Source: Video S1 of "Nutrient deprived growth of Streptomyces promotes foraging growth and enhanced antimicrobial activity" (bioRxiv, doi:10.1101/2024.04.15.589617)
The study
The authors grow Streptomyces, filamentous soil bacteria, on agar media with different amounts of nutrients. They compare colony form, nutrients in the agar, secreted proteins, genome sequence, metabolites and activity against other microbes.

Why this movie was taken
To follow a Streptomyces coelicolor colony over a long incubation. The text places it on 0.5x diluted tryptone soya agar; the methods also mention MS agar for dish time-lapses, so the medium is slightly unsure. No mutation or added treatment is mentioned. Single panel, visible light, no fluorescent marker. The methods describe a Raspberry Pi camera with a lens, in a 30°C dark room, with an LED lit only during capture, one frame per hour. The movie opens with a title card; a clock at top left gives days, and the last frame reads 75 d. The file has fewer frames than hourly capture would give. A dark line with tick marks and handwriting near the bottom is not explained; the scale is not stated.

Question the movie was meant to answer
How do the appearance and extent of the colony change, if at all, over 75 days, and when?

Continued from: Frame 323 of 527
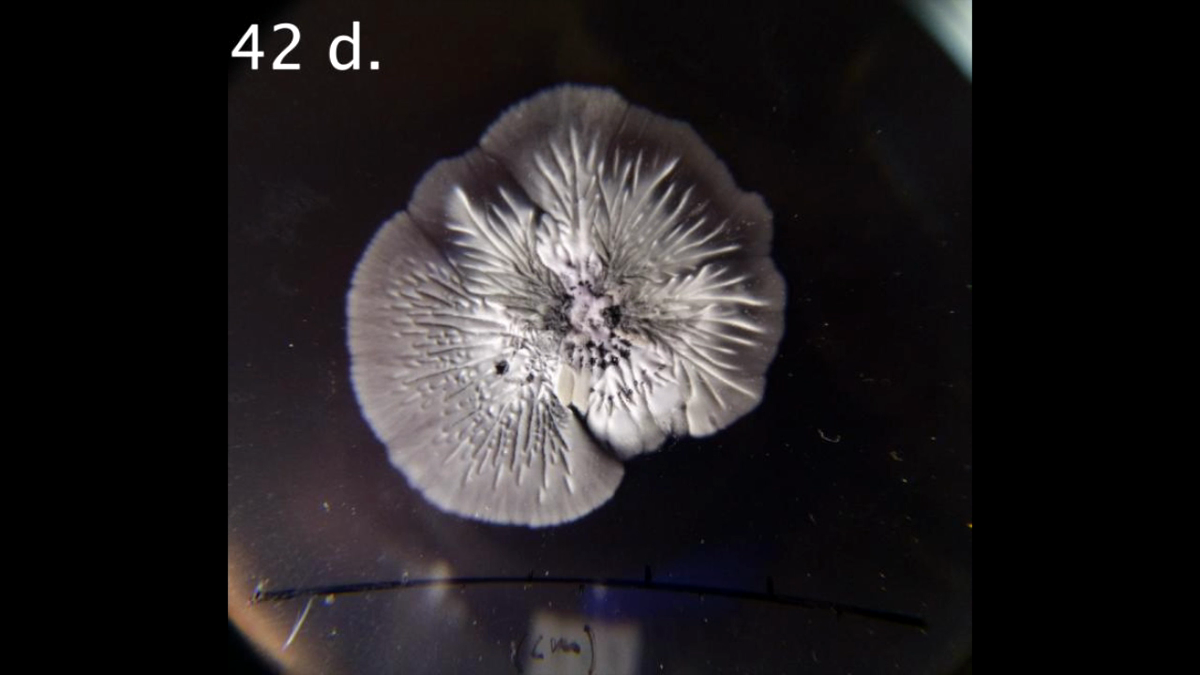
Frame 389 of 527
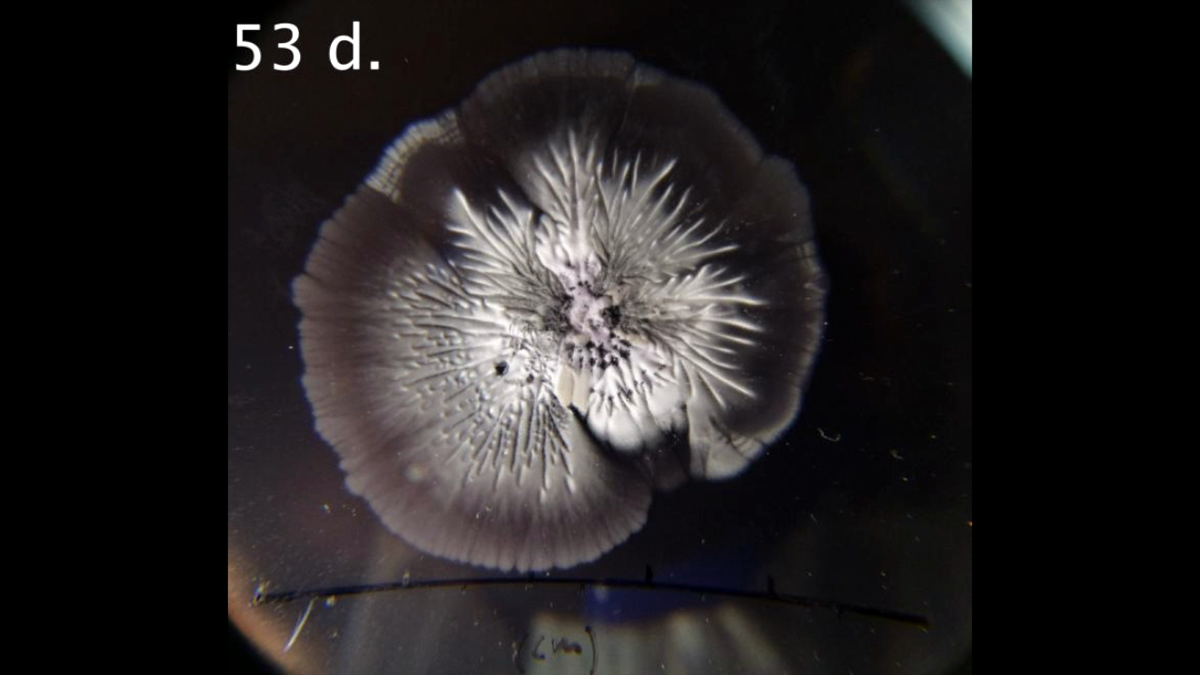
The colony continues in its thin-spreading mode, widening from about 3.6 to 4.4 cm at 0.3-0.4 mm per day per edge, so the tips advance slightly more slowly than before. Only the margin extends; the ridged centre keeps its form.

Each new zone of smooth mycelium is palest for a day or two after the front passes, then dims over about a week, commonly to half its brightness or less, leaving a narrow pale rim that travels with the front. The hyphae there may be losing aerial cover or biomass through autolysis, accumulating pigment or spores, or wetting; a lighting change at 47 d is too abrupt to explain this gradual loss. The margin also becomes finely scalloped, suggesting many small fronts advancing at slightly different rates.

A pale, finely ribbed patch starts at both flanks of the narrow recessed sector at 47-48 d, joins across its edge by about 50 d and widens outward. Similar pale, ribbed growth spreads along the margin beside the slow lobes, on the other side of the colony, by 53 d. Two separate sites producing it in the same week favour a locally triggered state, though heritable variants remain possible.

The slow lobes' white front hardly moves, but their dark fringe pushes on at about 0.3-0.45 mm per day, up to twice the lobes' earlier pace, and partly fills the notch. Switching to thin spreading therefore sped these sectors up.

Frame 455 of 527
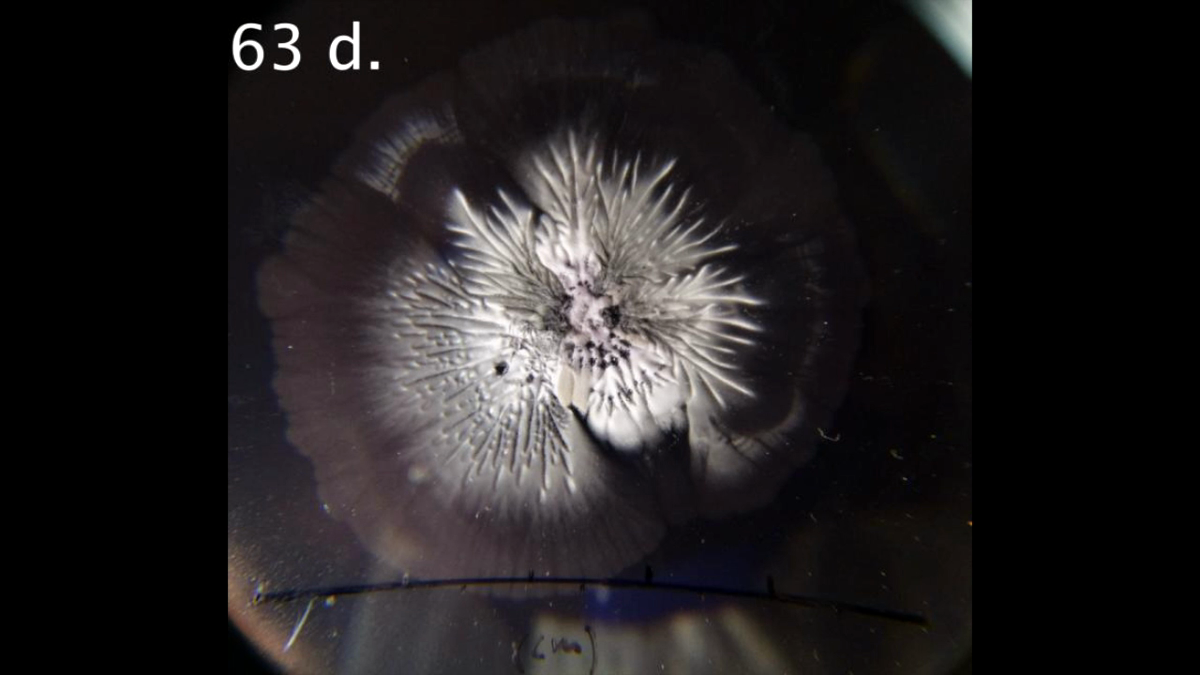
The colony is still spreading, but its advancing mycelium is now so thin that it nearly merges with the dark agar. It widens from about 4.4 to 5.0 cm, or roughly 0.3 mm per day per edge falling to 0.25, so tip growth is slowing but has not stalled. From about 56-58 d the pale rim fades and new mycelium is dark from the start. The centre keeps its brightness, so this is not general dimming. Peripheral hyphae are probably still exploring while branching less or raising few aerial hyphae, as nutrients fall or products accumulate.

The pale ribbed patch stays in place while dark mycelium grows beyond it. This weakens the heritable-variant idea and favours a local, temporary state. The pale arc in the sector beside the slow lobes is likewise left behind the front.

The slow lobes' fringe now advances at least as fast as its neighbours, at about 0.3-0.4 mm per day before slowing with them, making the notch shallow. The lobes' earlier lag therefore did not reflect a fixed limit on tip extension.

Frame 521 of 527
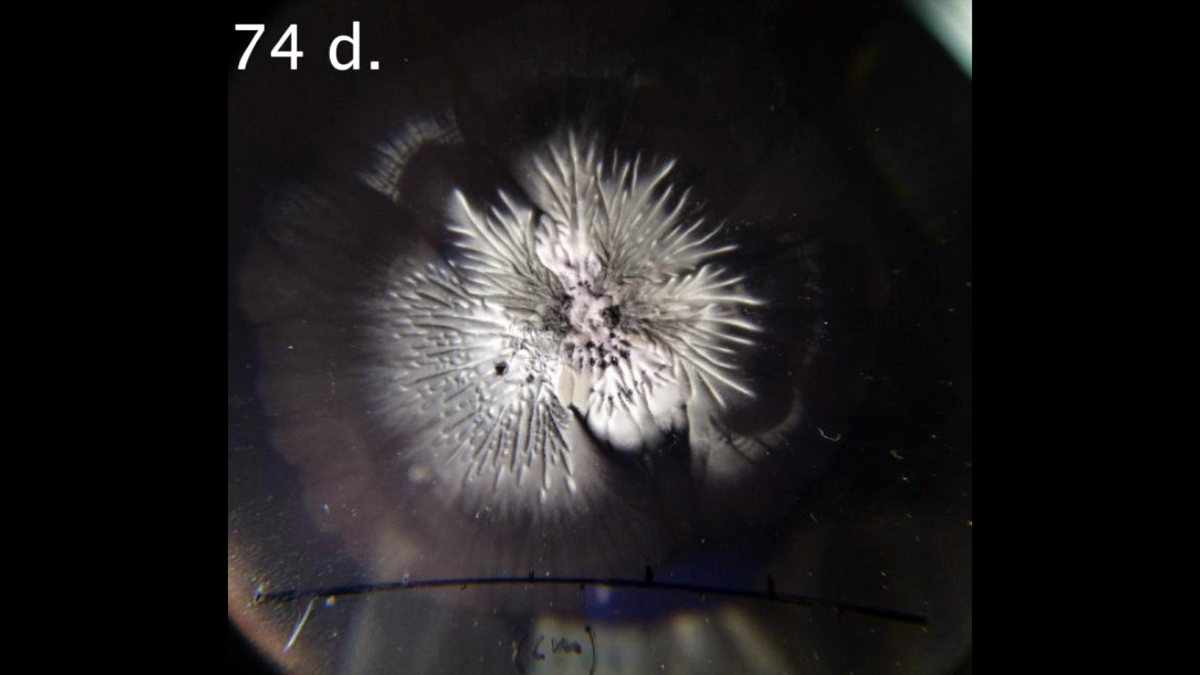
The colony slows sharply and comes close to a standstill. The margin advances at about 0.2 mm per day per edge at 63-66 d, 0.13 by 68 d, about 0.1 from 68 to 72 d, and 0.06 or less after that, against 0.4 earlier. The edge is faint but can still be followed: a thin, continuous ring of new mycelium is added around most of the colony until about 73 d. The slowing affects all sectors, including the former slow lobes, and brings the width to about 5.2 cm. Spread of hidden submerged hyphae beyond this edge cannot be excluded.

The outer mycelium stays only slightly paler than the agar, while the ridged centre stays bright. Aerial hyphae are probably sparse there. Because the tips slow together around the whole margin, a shared limit such as falling nutrients, drying agar, accumulated products or the approach to the edge of the dish is likelier than a change in one sector; the movie cannot choose among these.

Ridges, dark droplets, the arrested ivory lobe and the pale ribbed patch stay in place, marking mature mycelium left behind. The main transition therefore remains the staggered change to thin spreading at about 33-39 d in the fast sectors, with no visible return to dense, furrowed growth.

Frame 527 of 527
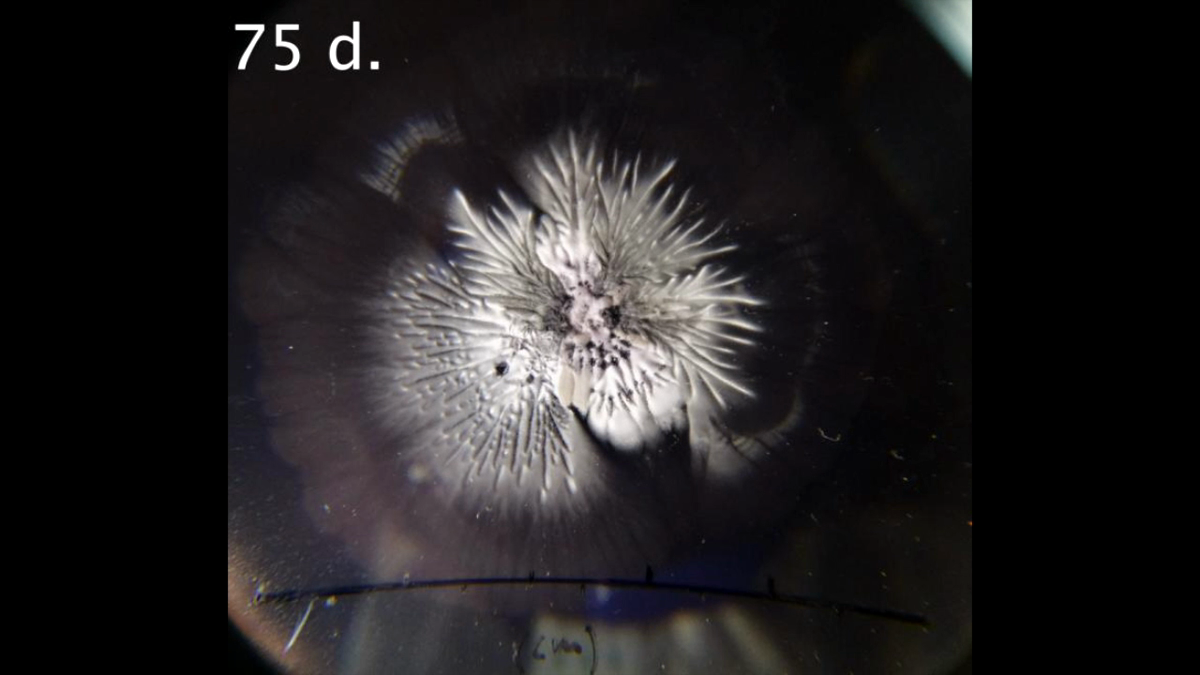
The colony does not visibly change over this last day: the ridged centre, dark droplets, arrested ivory lobe, pale ribbed patch and dim scalloped margin all hold their form and place. The margin had already slowed to about 0.1 mm per day or less, so growth is close to a stop, but a day of such creep is too small to tell from none. Viability and hidden submerged growth also remain unknown.

Over 75 days, the colony therefore differentiated within a week without ceasing to spread. It built dense, furrowed mycelium until about 33-39 d, then switched to thin spreading that slowed from about 48 d and almost stopped after 70 d, at about 5.2 cm. The switch brought no acceleration in the fast sectors, but up to doubled the pace of the slow lobes. In other work, *Streptomyces venezuelae* "exploration" also gives flat, spreading growth, but at about 1.5 µm per minute, some 2 mm per day, and *S. coelicolor* did not show it (PMC5207766), so this slow advance is not that behaviour. Hyphae probably kept extending while investing less in branching and aerial growth as nutrients fell, though the movie cannot test that cause or exclude genetic change.

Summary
*Streptomyces coelicolor* grows by extending and branching its hyphae, while older mycelium matures behind them. Here the founding growth appeared before the clock left 0 d, merged by 2 d and was pigmented and wrinkled by 3 d. Pale patches from 3-4 d fit aerial hyphae; spores were never identifiable. A dark halo, probably secreted actinorhodin-related pigment, spread ahead of the colony. The margin nevertheless kept advancing at about 0.4 mm per day per edge, taking the width from about 0.8 cm at 7 d to 2.3 cm at 27 d as dense, furrowed sectors that increasingly diverged.

From about 33-39 d, the fast sectors one after another laid down flatter, greyer mycelium without speeding up; the slow lobes followed at 41-44 d and sped up, by up to twofold. Each zone dimmed within about a week of the front passing, and new growth was dark from the start by 56-58 d. Spread slowed gradually from about 48 d, to 0.25 mm per day by 63 d and 0.1 or less after 70 d, reaching about 5.2 cm. Peripheral hyphae probably kept extending while branching less or raising fewer aerial hyphae, perhaps as nutrients fell.

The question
The colony changed clearly in both form and extent. It differentiated within a week yet kept expanding, then switched from dense, furrowed growth to thin, flat spreading at about 33-39 d in its fast sectors. Frames 97 and 223 show the first form; the switch falls mostly between frames 257 and 323, and frame 389 shows the ridged centre inside a broad, smooth band. The margin becomes faint after 60 d but can be followed, with new growth added until about 73 d; only whether the last trace of spread had stopped by frame 527 stays open. The movie shows one colony, with widths read from a handwritten ruler, and cannot identify the cause.

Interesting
1. Sectors of different appearance switched to thin spreading within about a week, but not together, and the slow lobes came last. This suggests a shared cue read locally, such as nutrient loss or accumulated products, rather than one mutation (moderately sure). In companion movies, colonies on FAM-agar were thin throughout, and spreading colonies given glucose or tryptone nearby became denser, pigmented or both, which fits a nutrient cue, though no unfed control was shown. Moving pieces of margin to fresh and spent agar, and sequencing both forms, would test reversibility and heredity.

2. The slow lobes advanced at about 0.2 mm per day while dense, but their thin fringe moved at 0.3-0.45, at least as fast as its neighbours. Their lag may therefore reflect investment in aerial growth and secretion rather than a limit on tip extension (fairly sure of the pattern, less of the cause). Tip tracking, biomass per area and sequencing of lobe and fringe would test this. The ivory lobe, arrested from about 23 d, should be included, since it may be a mutant or simply have been cut off from fresh agar.

3. Pale, ribbed growth formed at two separate margins from about 47-53 d, then was left behind by dark growth at both. This may be a temporary, local state (low to moderate confidence). Replicate colonies, sectioned and subcultured patches, and local transcriptomics would test it.

